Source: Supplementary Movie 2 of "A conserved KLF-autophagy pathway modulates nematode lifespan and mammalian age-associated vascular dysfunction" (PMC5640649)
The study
The authors change the levels of KLF genes in the nematode C. elegans, and of KLF4 in mammalian cells and mice, and test what this does to autophagy, lifespan and age-related traits. One trait is crawling speed, compared at several ages between wild-type worms, worms overexpressing klf-3 and daf-2 mutants.

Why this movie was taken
It is the wild-type (N2 Bristol) example at age 5 days, one of six movies (N2 and klf-3 overexpressor, each at 1, 5 and 9 days). A single worm was placed on a fresh agar plate without bacteria and filmed through a stereomicroscope by an automated tracker with a motorised motion system, so the background may shift. Single greyscale panel, no fluorescent marker. The methods give 2 images per second for 2 min, with the first 30 s discarded; the file has 514 frames. No clock or scale bar is visible in the frames supplied.

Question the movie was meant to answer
How does a wild-type worm of this age move on an agar surface without food, and how fast?

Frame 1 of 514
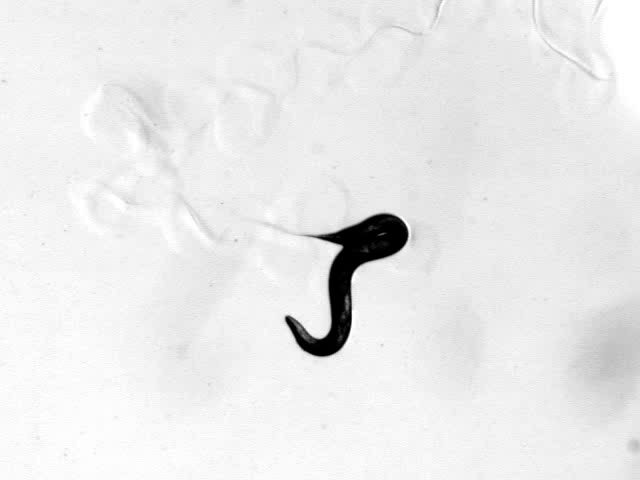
The system is one adult hermaphrodite-type body plan built for crawling: 95 body-wall muscle cells in dorsal and ventral bands, pulling on a flexible cuticle held taut by internal pressure. In *C. elegans* generally, cholinergic motor neurons contract one side while GABAergic neurons relax the other, and stretch feedback helps pass each bend from head to tail. A thin water film presses the worm against the agar, so backward-travelling bends become forward thrust. Off food, worms typically first search locally, mixing forward runs with reversals and sharp omega turns, then disperse. The movie tests how well this neuromuscular machinery performs at day 5, when wild-type decline may be starting; speed reflects both muscle capacity and behavioural choice.

Here the worm is strongly bent, probably partway through a sharp reorientation. The whip-like end is the tail, and the blunter, paler-tipped end is probably the head, where the pharynx lies ahead of the dense intestine. The body doubles back in a tight loop, with the tail against the mid-body, while the anterior half curves the other way. A groove in the agar continues from the tail, suggesting that it recently followed that path. The looping tracks nearby suggest repeated turning, though their age is unknown. One frame cannot establish direction or speed.

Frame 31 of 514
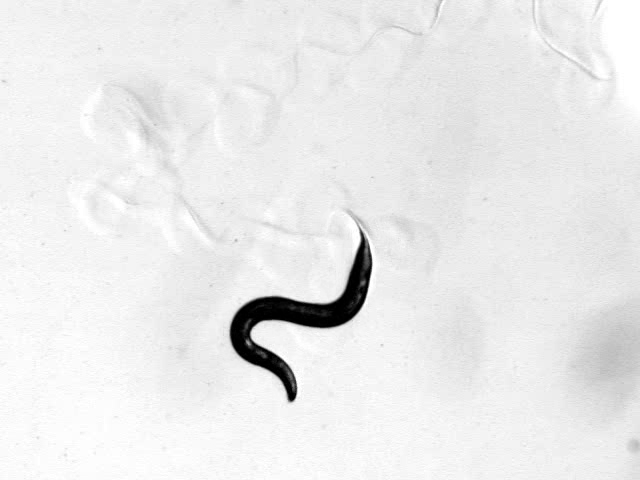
The worm crawls forward out of its sharp turn, confirming that the blunt end is the head. The head sets each new bend and the rest of the body follows: the mid-body bends move toward the tail while the tail is drawn around the old loop, leaving a fresh curved groove. This is probably the end of an omega-like turn, as the new heading largely reverses the path marked by the older groove, but its start was not filmed.

After a slow start, the head swings across, curls deeply back, then flexes the other way, so alternating activation of opposing muscle bands is intact here. The deep curl resolves into the next wave rather than another full turn. It could be food search or simply a large steering bend.

The tail advances roughly a quarter of a body length over these 30 frames. That is about 7 s if the whole file spans the stated 2 min, at roughly four images per second; every image differs from the one before, so at a literal two per second it would be twice as long. The bends also shift somewhat across the agar, so some motion is lost to slip.

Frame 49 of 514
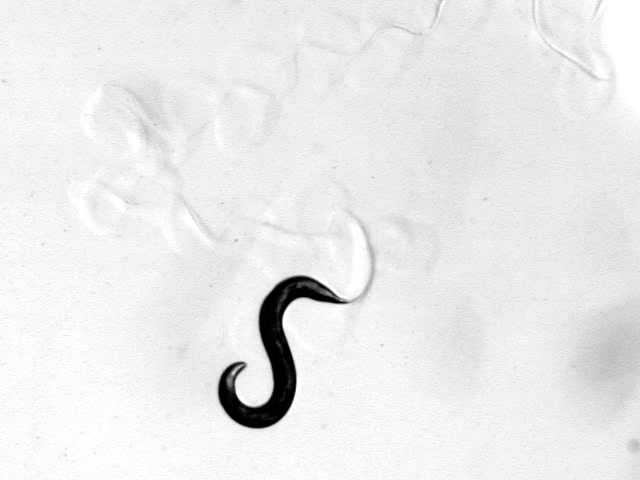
The worm keeps crawling forward while its head bends into another deep curl, so it is changing heading again rather than settling into a straight run. The head first turns to the side opposite the mid-body bend, as expected for alternating muscle activity, and its tip straightens midway. Instead of crossing to the other side, it then curls further until it points back toward the body. Sustained contraction of one head and neck muscle band probably drives this; without a visible vulva, I cannot tell whether it is ventral. It may be an omega-like turn starting without a reversal, or another deep steering bend, either being plausible during food search.

Meanwhile, the mid-body bend reaches the posterior and the tail draws forward, exposing more groove, so wave propagation remains intact. The tail covers a little over a quarter of a body length in about 4.5 s, clearly faster than before, although the mid-body bend still slips sideways.

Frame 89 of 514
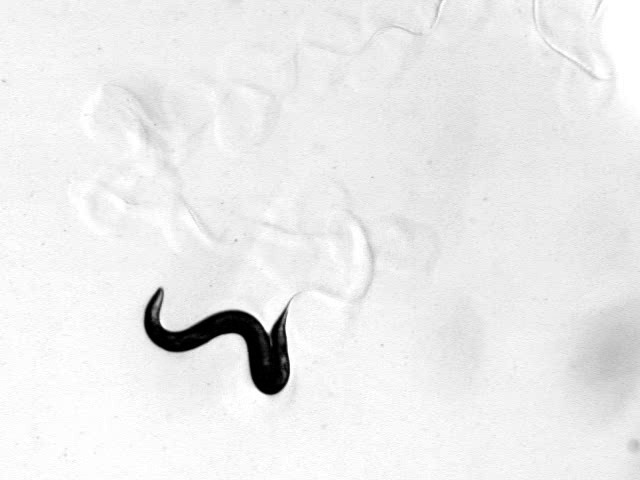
The worm completes the curl as an omega turn, settling the earlier doubt. The tip meets the mid-body, slides alongside it toward the tail, then bends away to lead a new path. No reversal preceded it in the sampled frames, so the turn arose during forward crawling. Counter-bending makes the net heading change smaller than the loop's full about-face, nearer a right angle.

Once free, the head flexes one way and then the other within a few seconds, and each new bend passes back along the anterior body. The head circuit has therefore probably released its sustained one-sided contraction and resumed alternating drive, while the deep bend persists farther back.

The tail advances for about 3 s, then nearly stalls for some 7 s. Over that time the loop shrinks shut, so the anterior progress is made mostly by drawing length out of the loop. Contact between the body segments and capillary drag may hold the posterior. The turn thus costs speed without showing muscle weakness.

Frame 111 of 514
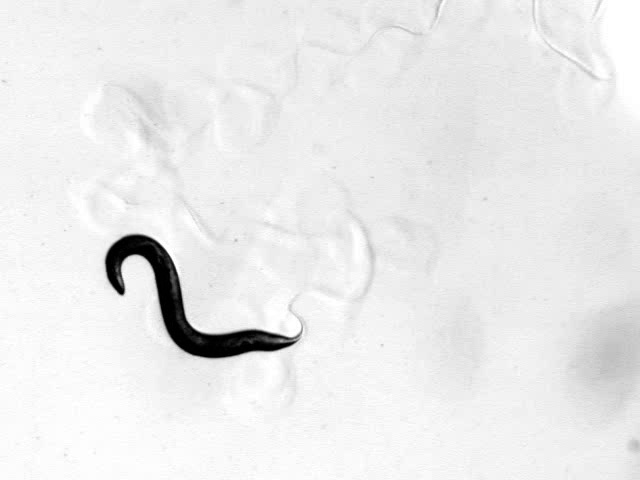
The worm pulls its posterior out of the omega loop and resumes whole-body crawling, while its head starts another deep turn. The touching segments separate about halfway through this roughly 5.5 s interval; the tail barely moves before then and clearly advances only near the end. This fits the idea that contact helped hold it, though simple uncoiling could also explain the lag.

The loop sweeps sideways over the agar as it opens, a slip that spends muscular work without matching forward progress. The bend formed at the neck travels back to the rear half, staying nearly fixed on the agar as the body slides through it, so traction is better there. The mid-body counter-bend largely flattens on its way back.

The head crosses to the side opposite the omega loop, its tip briefly straightens, then it curls into a hook. *C. elegans* omega turns are usually ventral, so this bend is probably dorsal and may be a large steering bend.

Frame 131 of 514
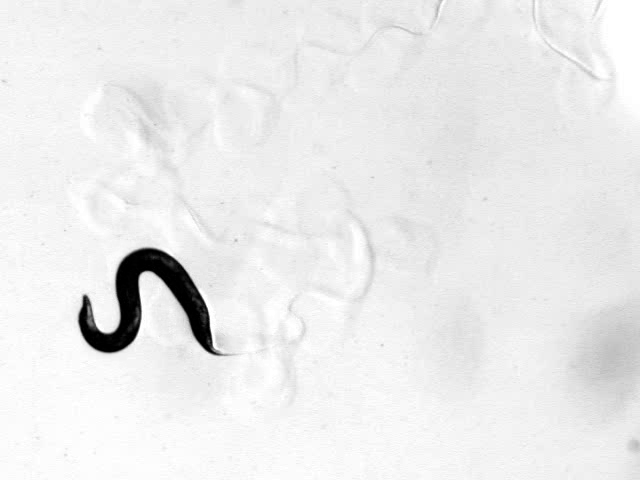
The worm turns its deep head bend into an ordinary travelling wave, favouring the large steering-bend reading over a second omega turn. The head curls further for about a second but never touches the body, then swings across and hooks the other way. The head circuit has probably passed drive from one muscle band to its opponent on schedule, unlike the sustained one-sided contraction of the omega turn.

The old neck bend passes into the mid-body, nearly holding its place on the agar as the body slides through, while the bend behind it flattens toward the tail. The tail starts slowly, then moves steadily along agar the body has just left, covering about a quarter of a body length in 5 s. Slip is thus much smaller than while the loop opened.

The swing has taken about 4 s and is not over, implying a cycle of at least 8 s. In other work, young wild-type adults crawl forward mostly near 0.5 Hz, with a slower minority near 0.17 Hz (PMC7986531), so this rhythm is slow. Early ageing, recent turning or the plate surface could contribute.

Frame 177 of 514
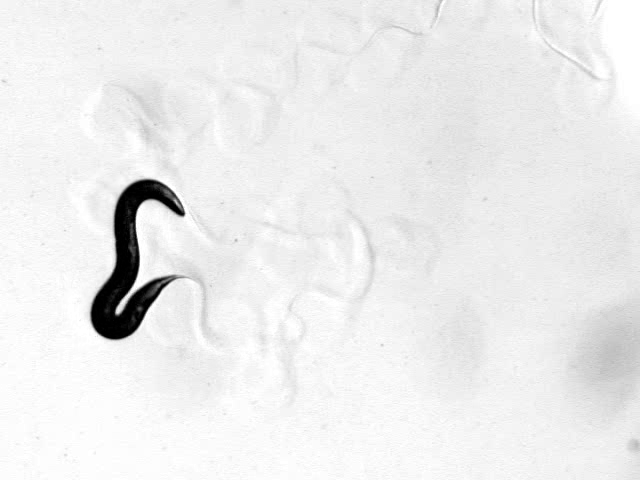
The worm makes a second omega turn: the hook at the previous frame was its beginning rather than the return of regular crawling, as I suggested. The head sustains its bend for about 4 s until it touches the mid-body, then slides along and counter-bends away within another 2 s or so. This loop bends toward the same body side as the first, fitting the known ventral bias. In other work, SMD motor neurons influence the depth of such turns and RIV their ventral bias (PMC5030097), so ventral drive in the head is probably prolonged here too. Again, I see no preceding reversal.

The tail follows its groove for about 6 s, then barely creeps for the next 6 s while the anterior draws length from the shrinking loop. The body segments stay in contact until the last half second or so, so contact drag could hold the tail, as in the first omega turn; slow uncoiling may contribute.

The freed head flexes briefly to the opposite side, then curls deeply toward the omega side again, perhaps beginning another turn. Repeated turning keeps the worm local, consistent with food search, and lowers net speed even though its muscles bend strongly.

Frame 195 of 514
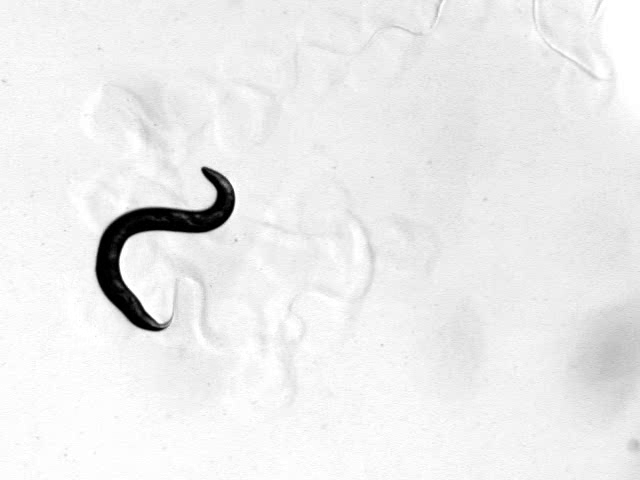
The worm does not make the third omega turn I suggested: its head crosses to the opposite side, and the pending curl becomes a travelling wave. The tip deepens its curl for about a second, flicks outward by about 1.5 s, then bends progressively into a hook by the end of this 4.5 s interval. Drive has thus probably switched from the omega-side (likely ventral) head muscles to the opposing band. Whether the hook deepens or resolves remains open.

The previous omega-side curl passes from the neck into the mid-body as the anterior slides forward. The shallow counter-bend between it and the old omega bend flattens away, so the two same-side bends merge into one broad C. Weak opposing contraction or passive unfolding of the tight loop could cause this.

The tail stays almost still for roughly another 1.5 s although the body segments no longer touch, so contact alone cannot explain its stall. It then resumes advancing along its groove, but less than the anterior does, while the mid-body slips outward. Wave propagation therefore recovers after the turn before full traction does.

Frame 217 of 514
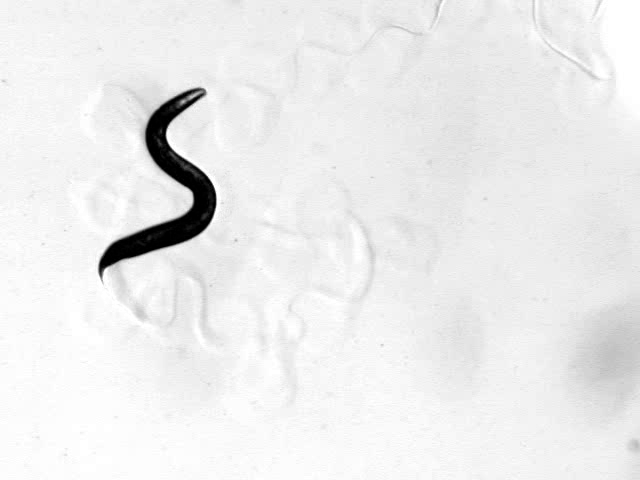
The worm returns to regular forward crawling: the hook left open in the last note resolves into a travelling wave, not another tight turn. It deepens for roughly 1.5 s, then the tip flicks outward and the head bends across to the omega side. Drive has probably passed back to the likely ventral head muscles. The time between opposite head bends is again about 4–5 s, consistent with the slow cycle estimated earlier.

The former hook becomes the mid-body bend, moving only slightly on the agar while the body slides through it. Behind it, the broad C left by the omega turn passes rearward and opens until only the tail is bent, leaving a more regular S-shaped wave.

The tail follows its groove for roughly a quarter of a body length in about 5.5 s, without stalling. Thrust therefore recovers as the wave becomes regular, suggesting that repeated turning contributes to the low net speed. The new head bend is still moderate, so it could steer the worm or deepen into another omega turn.

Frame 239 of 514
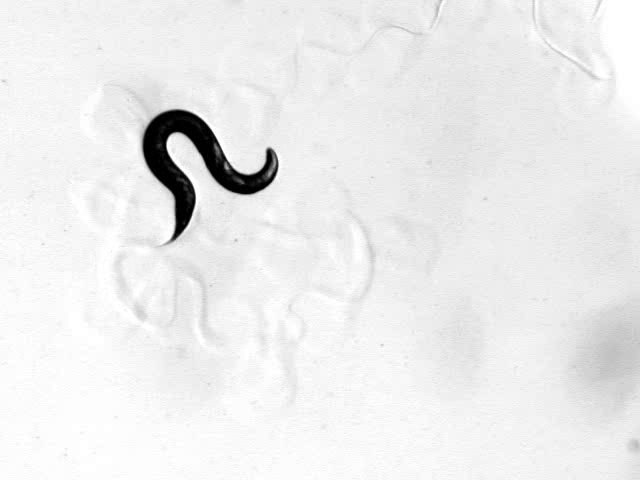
The worm makes another deep omega-side turn, but releases it before the body touches itself, so this falls between a large steering bend and a full omega turn. The head curls for under 2 s until its tip points rearward, then the tip straightens and swings outward into an opposite-side hook by the end. From the previous outward flick to this one takes about 6 s, against 4–5 s before, so the likely ventral head drive is probably both strong and somewhat prolonged here, yet still ends by itself. The anterior path nearly reverses at the U-bend, then the new hook partly cancels that change.

The U-bend passes from neck to mid-body, slipping by less than a body width, while the older bend reaches the tail. The tail advances a little over a quarter of a body length in 5.5 s, but slows near the end while the anterior keeps advancing. With no contact between segments, this favours drag or lost traction around a tight bend as a cause of such slowing. Whether the new hook steers or deepens remains open.

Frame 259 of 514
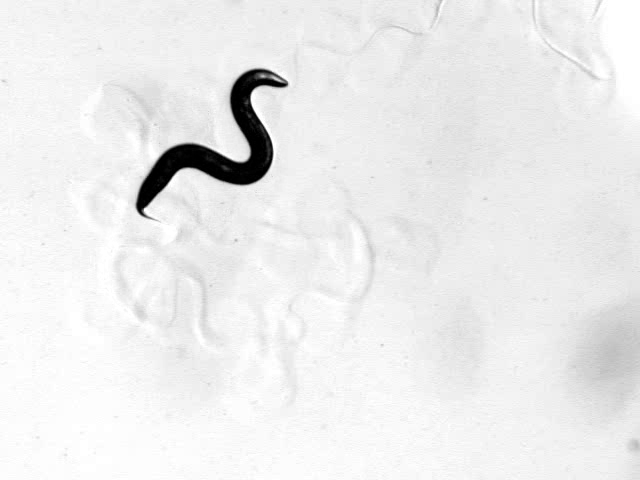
The worm turns the opposite-side hook into another travelling wave. The head deepens the hook for about 2.5 s until its tip points back toward the body, then flicks outward and bends to the omega side by the end of this 5 s interval. Both sides can therefore bend strongly, with no sign that the opposing, likely dorsal, muscles are weak. This half-cycle again takes about 6 s from flick to flick, so the deep opposite-side bend is held as long as the omega-side one before it, and drive is probably still alternating on a slow rhythm.

The hook passes from neck to mid-body almost in place on the agar, which probably anchors the anterior as it slides forward. Behind it, the older U-bend opens and slips, swinging the posterior sideways. The tail tip stays put for about 2.5 s and then shifts only about a tenth of a body length, its whip trailing in a sharp kink, probably from surface drag. With no body segments touching, this strengthens the view that opening a tight bend itself delays the tail. The omega-side head bend could still steer or deepen.

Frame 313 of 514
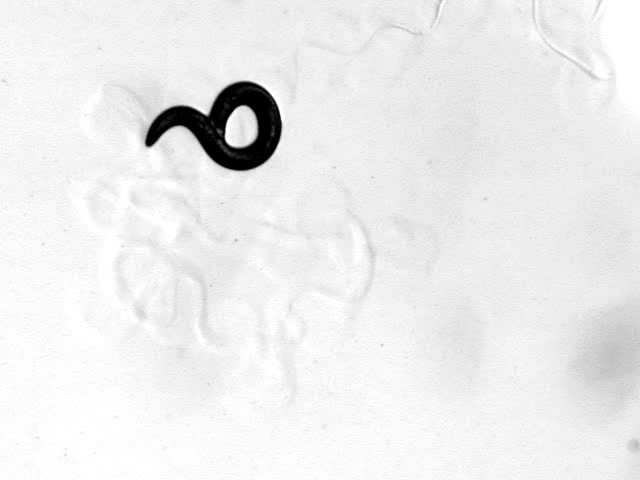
The worm makes a third omega-type turn, but this one goes deeper than the first two: its head goes on to circle its own tail. The bend left open last time deepens within 2–2.5 s until the head touches the body, then slides rearward along it. Instead of promptly counter-bending as in the earlier omegas, the head passes the base of the tail and curls again toward the same, likely ventral, side around it. A clear opposite bend starts only about 11 s in and is strong by the end of this 13.5 s interval. Ventral head drive was therefore probably prolonged or renewed; body contact could also have blocked the counter-swing. No reversal precedes the turn here either.

The tail draws forward steadily while visible, and the main bend slips only slightly as the body slides through it. This weakens my view that a tight loop by itself stalls the tail; local traction probably matters too. The narrow coil finally opens into a ring as the head leads out, back toward the side it came from. The body centre shifts by less than a tenth of a body length throughout, so vigorous bending yields almost no dispersal.

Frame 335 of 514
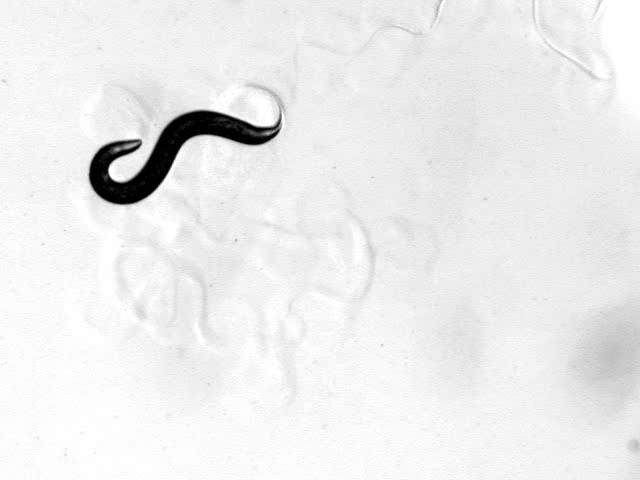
The worm unwinds from its coil into a regular S-shaped crawl, then starts another deep bend on the omega side. The head extends away from the coil for about 2 s, then crosses to the likely ventral side and curls for the remaining 3 s or so, until its tip points back toward the body, roughly a body width away. Ventral head drive has probably returned on the usual rhythm, since this swing again takes about 4–5 s.

Uncoiling shows where the turn has sent the worm: its body axis now lies some 140° round toward the side opposite the loop. The first two omega turns instead left it heading toward the loop's own side. In other work, deep "delta" turns over-turn through the ventral side to leave the worm facing dorsally (PMC5030097). This coil resembles one, although in a typical delta turn the head crosses over the body, whereas here it rounded the tail.

The posterior threads out along the ring it made, exposing a curved groove with little sideways slip. The tail then follows the groove around roughly half the ring once the segments separate, so a tight bend need not lose traction. The opposite-side bend passes into the mid-body nearly in place, so wave propagation remains intact after prolonged coiling.

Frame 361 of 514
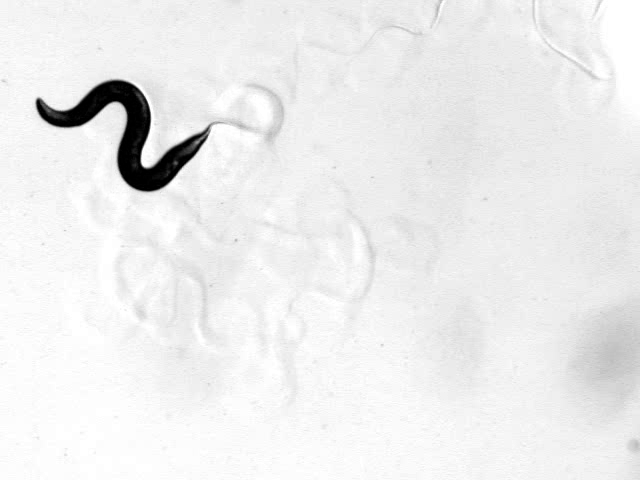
The worm releases its deep omega-side bend and crawls forward without making a fourth omega turn. The head reverses within about 1 s, curls into an opposite-side hook by roughly 4 s, then flicks outward and bends toward the omega side again by the end of this 6.5 s interval. Drive is probably alternating between the likely ventral and opposing head muscles on the same slow rhythm, with a half-cycle near 4–5 s.

Both bends travel rearward, leaving a clear train of alternating curves, so wave propagation is regular. The omega-side bend drifts tailward across the agar by somewhat less than a body width, so some thrust is lost to slip. The tail covers most of its roughly quarter-body-length advance in the first 2–3 s, then creeps with its whip kinked while the anterior extends. No segments visibly touch, so drag or bend opening explains this lag better than contact. The head now leads away from the cluster of earlier tracks, but one swing cannot show that dispersal has begun.

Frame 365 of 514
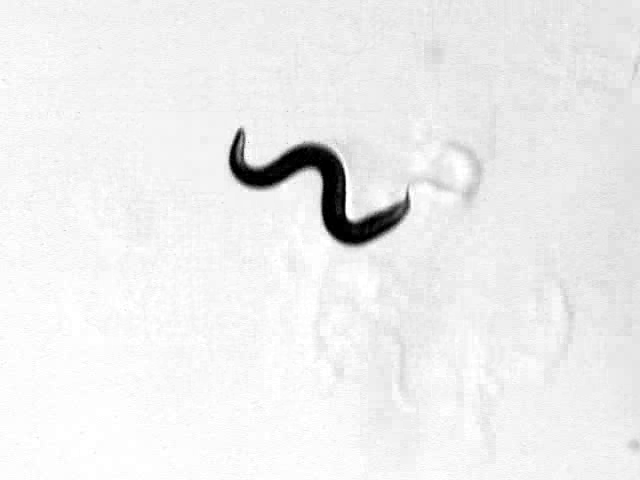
The worm keeps crawling forward by deepening its omega-side head bend, so drive to the likely ventral head and neck muscles is probably still rising. Over about 1 s the head swings progressively, until its pale tip points roughly across the line of the neck. This is too early in the usual 4–5 s half-cycle to tell an ordinary steering bend from the start of another omega turn. Most of the large apparent displacement comes from the stage recentring the worm: judged against the ring-shaped groove, its head tip moves only about a tenth of a body length.

Behind the head, the anterior bends nearly hold their place on the agar. The rearmost bend shifts tailward by less than half a body width while the posterior sags sideways, and the whip kinks more sharply with its tip almost stationary. The tail lag therefore continues without segment contact, again favouring drag or local slip, although 1 s is too short to measure crawling speed.

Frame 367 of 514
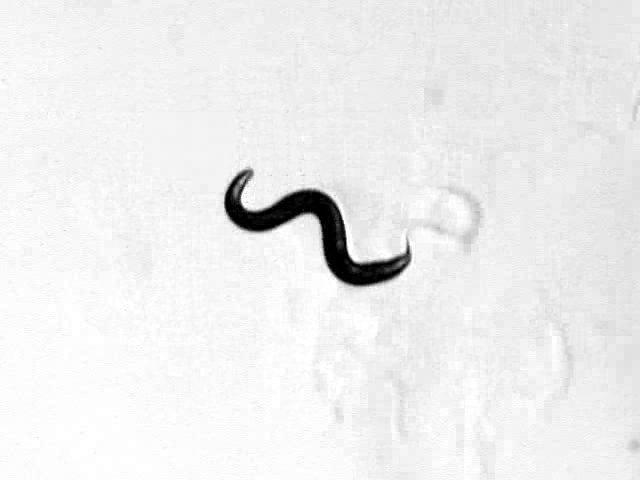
The worm keeps deepening the same omega-side head bend, so drive to the likely ventral head and neck muscles is probably still building. Over roughly 0.5 s the pale head tip swings further inward and begins to point back over the anterior body. Measured against the ring groove, the tip moves only a few percent of a body length, and the outer curve of the neck edges outward, so this is mostly curling rather than advance. The bend is still early in the usual 4–5 s half-cycle, leaving both a steering bend and a fourth omega turn possible.

The anterior body bends hold nearly still on the agar, while the rearmost bend shifts tailward by about a quarter of a body width. The posterior swings sideways around an almost fixed whip tip, sharpening the kink. Local drag on the slender, flexible tail could explain this, but the resulting slip and tail lag do not show that posterior muscle is weak.

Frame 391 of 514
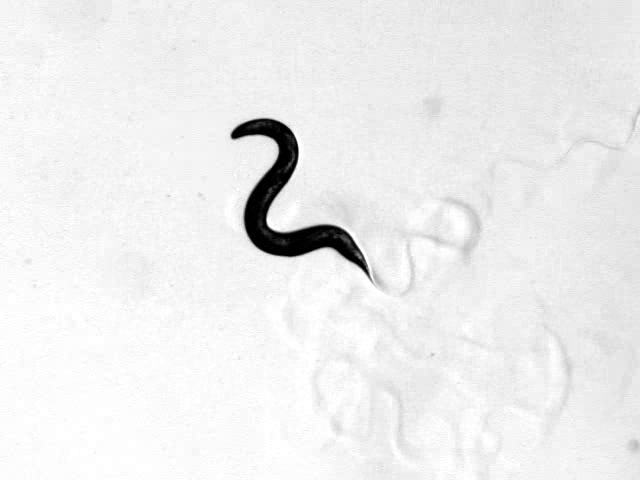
The worm releases its omega-side bend and keeps crawling, so this does not become a fourth omega turn. The head curls for about 1 s more until its tip points back along the body, then flicks outward by 2 s and bends steadily into an opposite-side hook over the last 3–4 s. Drive has thus probably switched from the likely ventral head muscles to their opponents, with the half-cycle still near 5 s.

The omega-side U-bend passes from neck to mid-body, slipping tailward by about a body width. The tail follows its groove for roughly a quarter of a body length, mostly in the first 3 s as the rearmost bend runs off the tail, then almost stops. Because the whip has straightened by then, its kink cannot explain this stall; backward slip of the body bends fits better. The same early advance and late pause occurred in the previous half-cycle, so tail progress may be stride-linked.

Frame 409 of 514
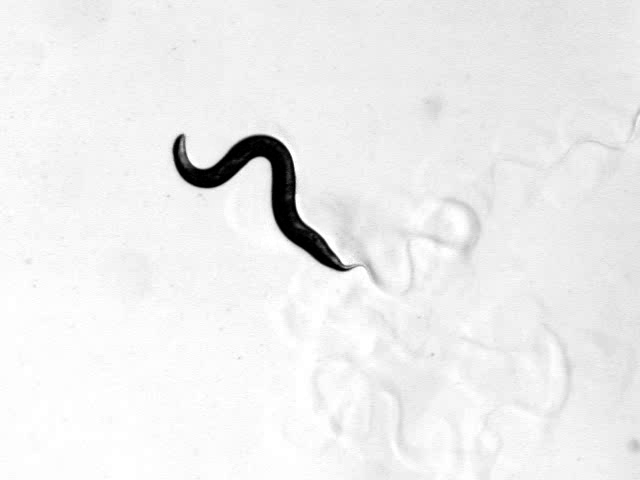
The worm converts its opposite-side hook into a travelling wave and keeps crawling forward. The head curls for about 1.5 s until its tip points back toward the body, then flicks outward and bends steadily to the omega side. Drive has probably returned to the likely ventral head muscles. This half-cycle, from one flick to the next, took closer to 6 s, at the slow end for this worm.

The hook passes from neck to anterior mid-body, shifting across the agar by less than a body width. Behind it, the older U-bend flattens and slips sideways by about a body width, so anterior progress comes mainly from straightening the posterior half. The tail only creeps, gaining less than a tenth of a body length, and near the end its base swings past the almost stationary whip and kinks it. This is the same late lag as in the previous half-cycles, but without a fresh burst of tail advance, so a link between tail progress and stride remains tentative.

The head now reaches agar beyond the visible tracks, and no full omega has occurred since the coil opened, so a forward run is becoming more plausible.

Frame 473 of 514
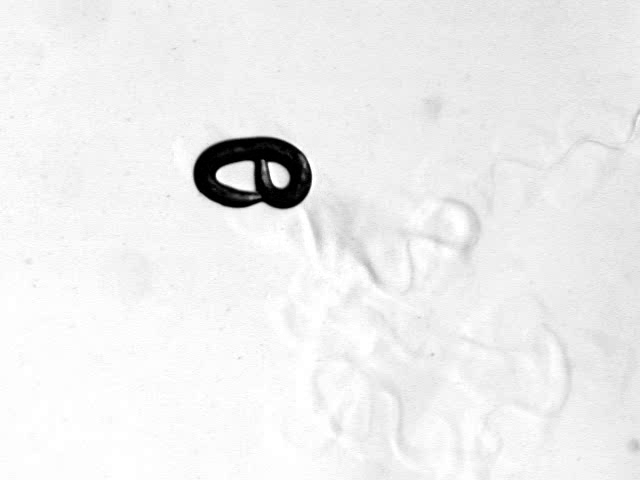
The worm makes a fourth deep omega-side turn and winds into a second coil, so the forward run I was expecting does not start. The omega-side head bend deepens for about 3 s, and at about 4 s the tip closes a small loop against the mid-body. The head slides rearward along the posterior to the tail by 8 s, extends past it, then curls around it over the next 5 s. By 16 s it has curled inward across the ring, its pale tip against its own inner wall.

As in the third turn, drive to the likely ventral head muscles was probably prolonged or renewed, or contact with the body blocked the counter-swing. The neck forms only a shallow opposite bend, which flattens, leaving the omega-side bends joined in a ring. Again I see no preceding reversal.

The tail draws inward without a lasting stall, covering about a third of a body length in the first 10 s, while the body centre shifts by well under a tenth. The muscles still bend strongly, but the worm gains almost no distance; whether food search or altered head control causes this repeated coiling is unclear.

